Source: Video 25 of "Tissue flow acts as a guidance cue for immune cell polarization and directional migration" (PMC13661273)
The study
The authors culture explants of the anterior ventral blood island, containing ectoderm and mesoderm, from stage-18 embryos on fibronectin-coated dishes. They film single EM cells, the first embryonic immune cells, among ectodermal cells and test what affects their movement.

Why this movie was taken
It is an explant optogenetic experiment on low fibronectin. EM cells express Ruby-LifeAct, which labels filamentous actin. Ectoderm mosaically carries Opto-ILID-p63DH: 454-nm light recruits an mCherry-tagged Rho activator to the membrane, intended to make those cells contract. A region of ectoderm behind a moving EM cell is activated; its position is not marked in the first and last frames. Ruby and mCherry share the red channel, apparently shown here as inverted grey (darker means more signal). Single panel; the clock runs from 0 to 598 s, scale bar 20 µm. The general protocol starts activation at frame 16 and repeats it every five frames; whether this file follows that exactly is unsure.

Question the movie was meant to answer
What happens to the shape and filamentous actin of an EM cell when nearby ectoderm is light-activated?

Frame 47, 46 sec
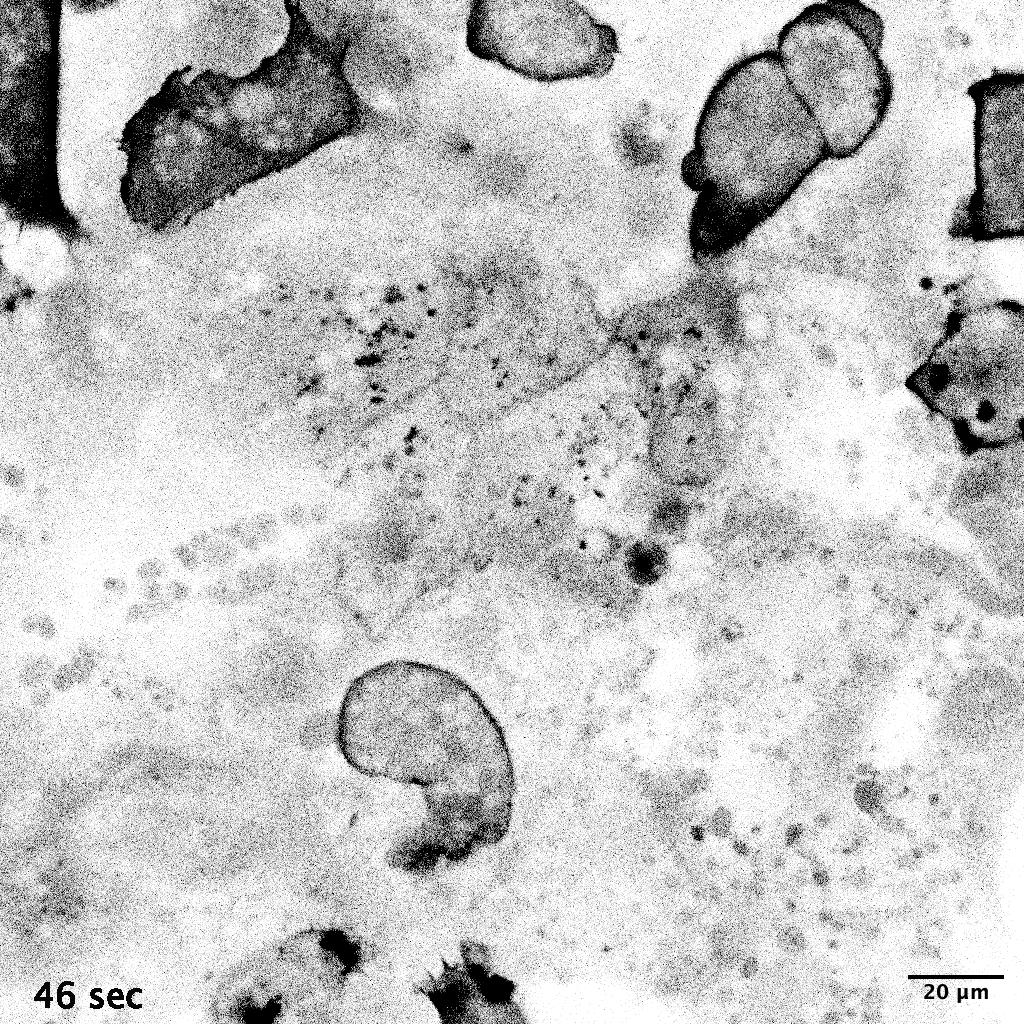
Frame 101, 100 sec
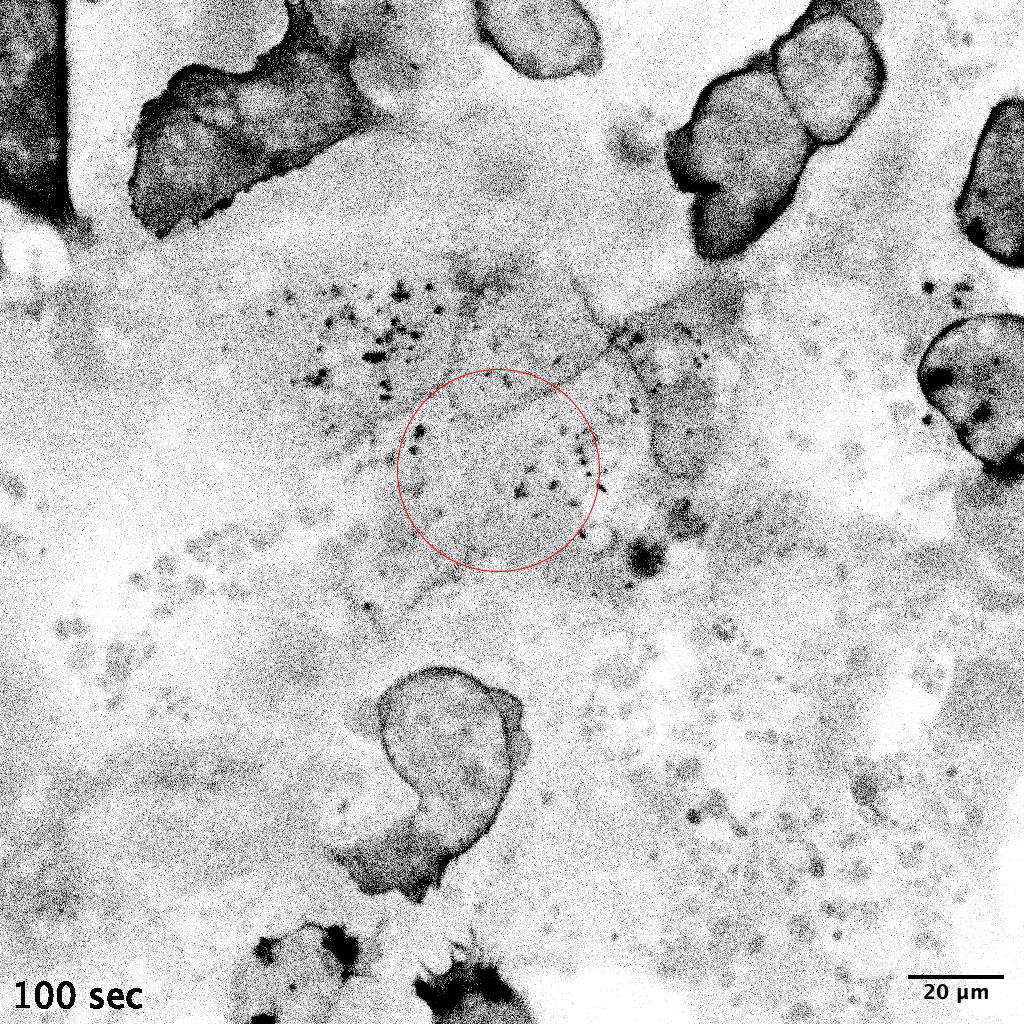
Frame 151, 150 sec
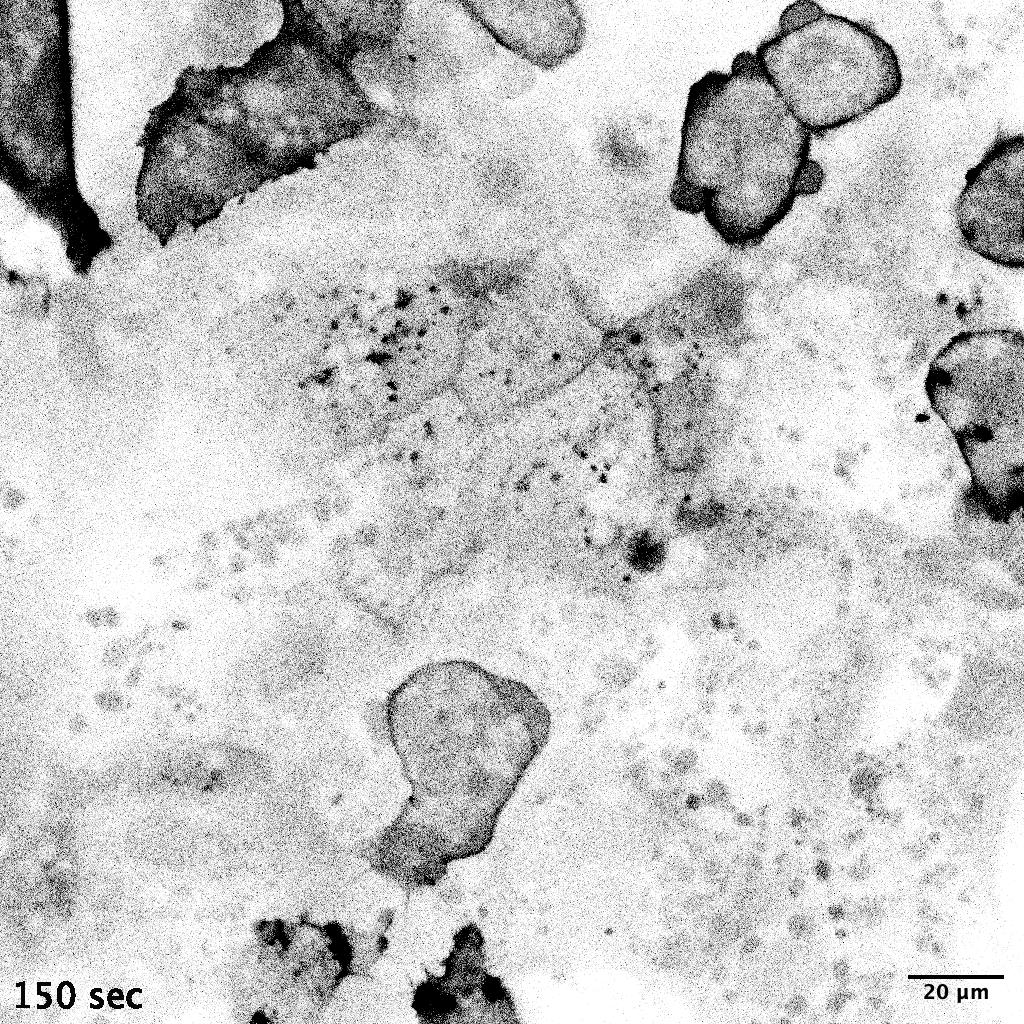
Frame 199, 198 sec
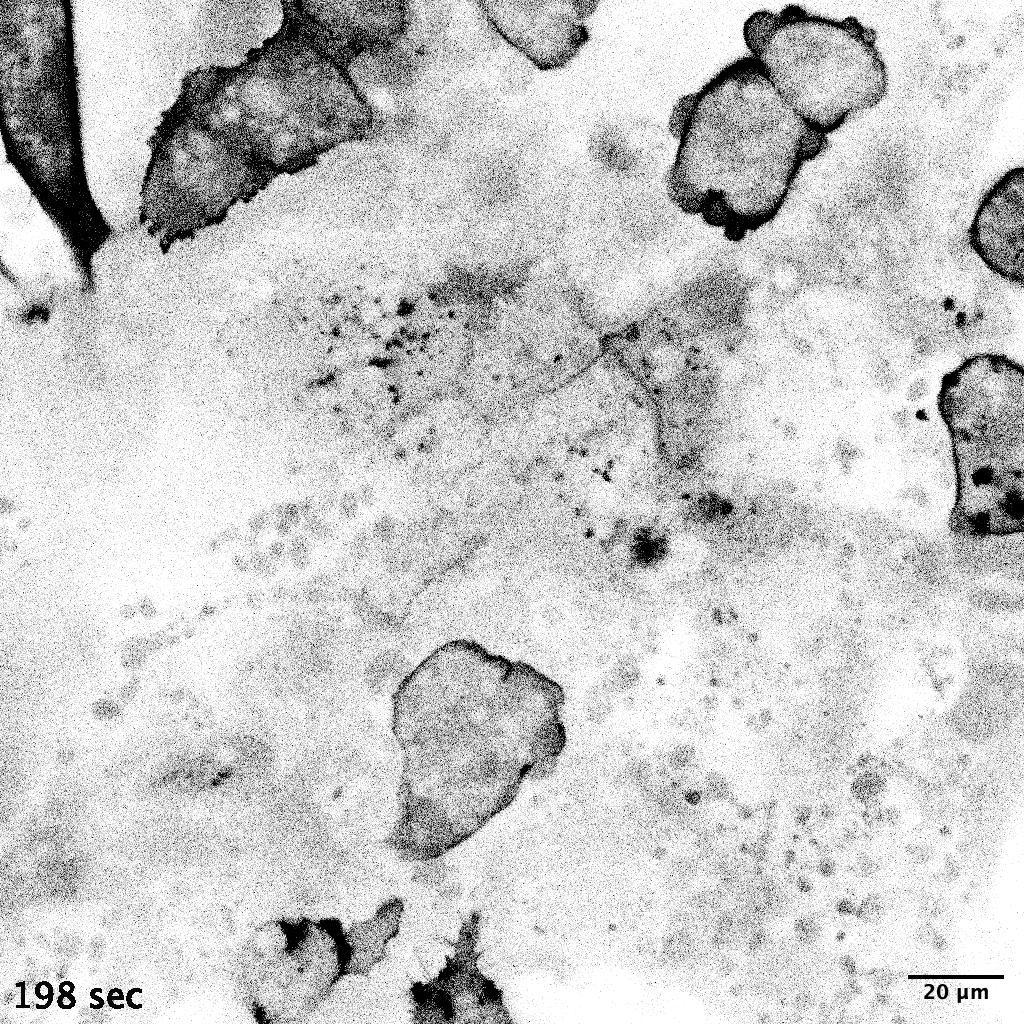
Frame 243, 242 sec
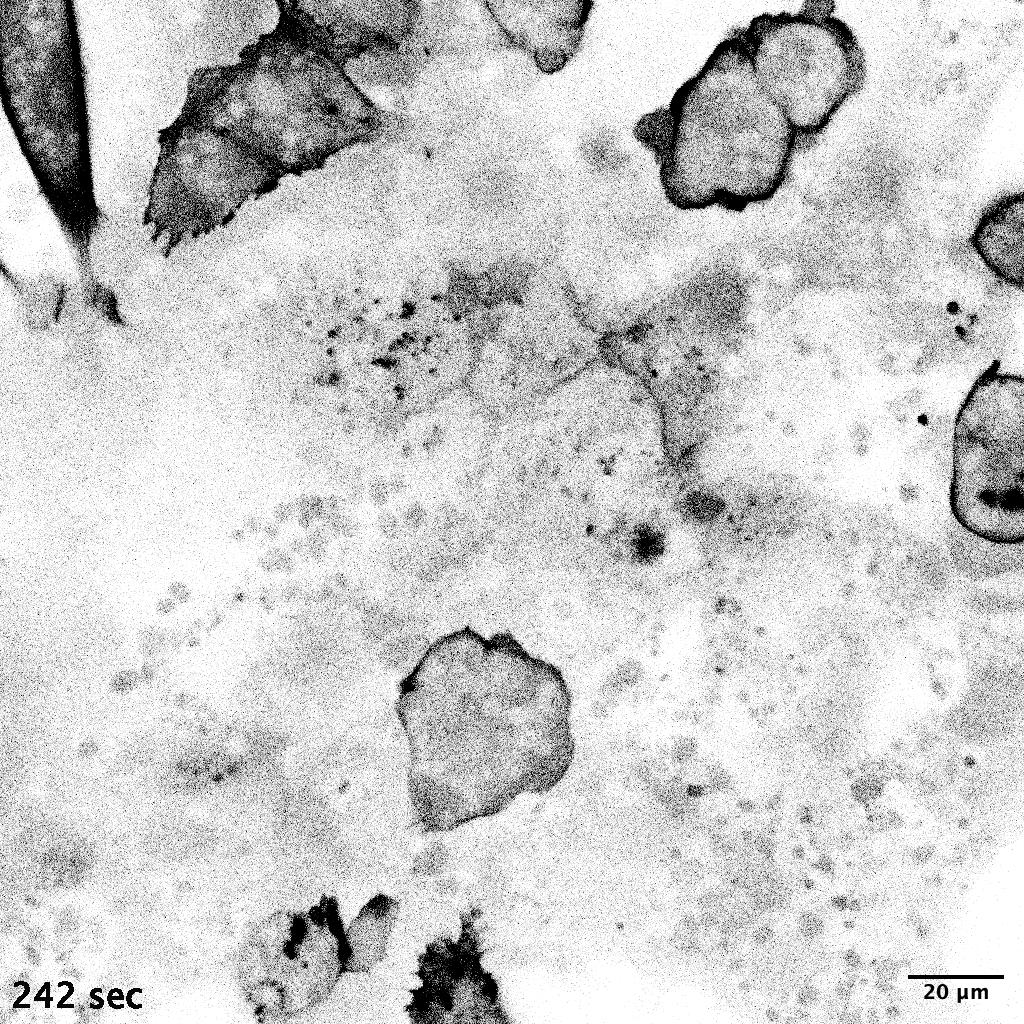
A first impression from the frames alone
EM-like cells on different sides of the target lose protrusions in a similar window and regain them late. Seen: the followed cell's front stalls and withdraws (about 75-200 s). The paired cell's actin-dense protrusion toward the target collapses into blebs (about 70-150 s). A block-shaped cell at the right edge rounds up (about 50-150 s). Late on, a pointed tip grows from the pair (from about 461 s), an actin-dense point forms on a right-edge cell (from about 390 s), and the followed cell rebuilds its front (573-598 s). Inference: the shared response may be loss and recovery of polarity rather than turning away from the target, carried by tissue tension, a released factor such as ATP, or light itself. Against it: the spread cell keeps its serrated edge and the far-left cell elongates in the same period. Note 6 looked only for a shared direction.

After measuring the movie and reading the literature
Immune cells respond individually, without shared polarity loss
After a patch of frog skin cells is made to contract by light, two of seven nearby immune cells or cell groups clearly pull in a protrusion and a third probably does, but three others extend one at that very time, so this single movie does not show a shared loss and recovery of polarity.

When a patch of skin cells is made to contract by light, do the immune cells around it lose their fronts together and later regain them? The controls that could settle cause, several labelled cells in lit explants without the construct or in unlit ones, were not available. What one movie can show is whether the cells act together, and they do not: of seven scored cells or groups, two clearly retract in the proposed window, one probably does, three extend and one does neither.

Light is marked every five frames from 16 to 101. The Rho activator gathers by t=18 and declines in the circle after 100 s; it also gathers outside the circle, so activation was broader than drawn, and northwest of it does not decline until after 250 s.

The followed cell's first front advanced until about 114 s and then withdrew. Its opposite side later advanced about 17 µm, with an actin-dark front facing the target at frames 300-420. That is repolarisation, the paper's own point, rather than simple loss. The pair's protrusion toward the target grew about 9 µm during the light and shrank afterwards; blebs were there from frame 1. The block-shaped right-edge cell looks rounder, but it is sliding out of the image.

In the same 75-200 s the far-left and bottom-middle cells extended (12.9 and 7.2 µm), and the lower right-edge cell made an actin-dense foot. Late regrowth is scattered, and the far-left cell shortens while others grow.

Neither of two other optogenetic explants shows shared collapse, but each follows about one cell. The uncontracted in vivo control lasts only 144 s.

The source paper already describes protrusion loss and regain as ectoderm retracts. In its peer review file a reviewer raised the differing cells in this very movie; the authors replied that sensitivity varies, that the right cell was expelled at the explant edge, and that the doublet transiently protruded. The extended figure for this movie could not be viewed.

Best reading: individual protrusion turnover (about 75%). Bias by flow in the two nearest groups is plausible but untested: my displacement measurement shows inward motion before contraction could act and no steady inward motion closest to the target. A response to the light ending is possible in two of seven, with three opposed. A side finding is that the marked light stops at frame 101 or earlier in all three explant optogenetic movies, although the Methods say until the end.

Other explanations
1) Shared, non-directional polarity loss and recovery (first reader): about 5%. For: followed front and pair (2 of 7) peak near light-off (about 78-114 s). Against: 3 of 7 extend in the window, blebs pre-exist, the followed cell builds a front toward the target, recoveries are scattered (about 200, 390, 460, 573 s).
2) Retraction in near cells when contraction relaxes after light-off: about 12%. For: 2 of 7 decline as mCherry puncta in the circle decay. Against: motion in tiles within 20 µm turns outward only at about 335 s; puncta northwest of the circle do not decay until after 250 s; the followed front points away from the target while the pair's points toward it.
3) Blue-light damage or direct light effect: about 5%. For: recruitment spreads beyond the drawn circle, so stray blue light reached further than marked, and PC3 motility depends on blue-light intensity (PMC8718804). Against: 3 of 7 cells extended; Video 27's lit cell did not collapse in 144 s.
4) Released factor such as ATP: about 3%. Untested here; no delay rising with distance can be shown with 7 partly cropped cells. The paper's apyrase result concerns persistence and speed of radial migration.
5) Image-edge cropping: explains part of the right-edge claim only.

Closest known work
Nearest: PMC13661273 (opened; same movie): protrusion loss and regain with ectoderm retraction, and unequal bystander responses discussed in the Peer Review File. Left as new: only a count showing that 7 cells do not act together, and the possible off-response in 2. PMC10393062 (opened, passages): iLID on/off half-times 5.1 and 20.3 s in HeLa cells and reversible p63 Rho activation; no bystander immune cells; its off-rate is faster than the decay in this movie (about 100 s to half). PMC8718804 (opened, passages): blue light changes PC3 motility by intensity; no collapse at a distance. PMC9337749 and PMC8942371 (not opened, abstracts): bleb review, protrusion-retraction cycles. Six searches returned no report of shared bystander collapse.

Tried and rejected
Whole-field threshold tracking merged the pair and spread cell with other tissue and lost the followed cell; a check returned no output; first tip curves leaked and were replaced by per-cell thresholds, which still jump for the lower right-edge, far-left and spread cells. Blebs were judged by eye only. Tissue displacement was too noisy to time contraction onset or release. Video 4 was too slow. No statistical test of synchrony: 7 partly cropped cells with one or two events each would not support it.

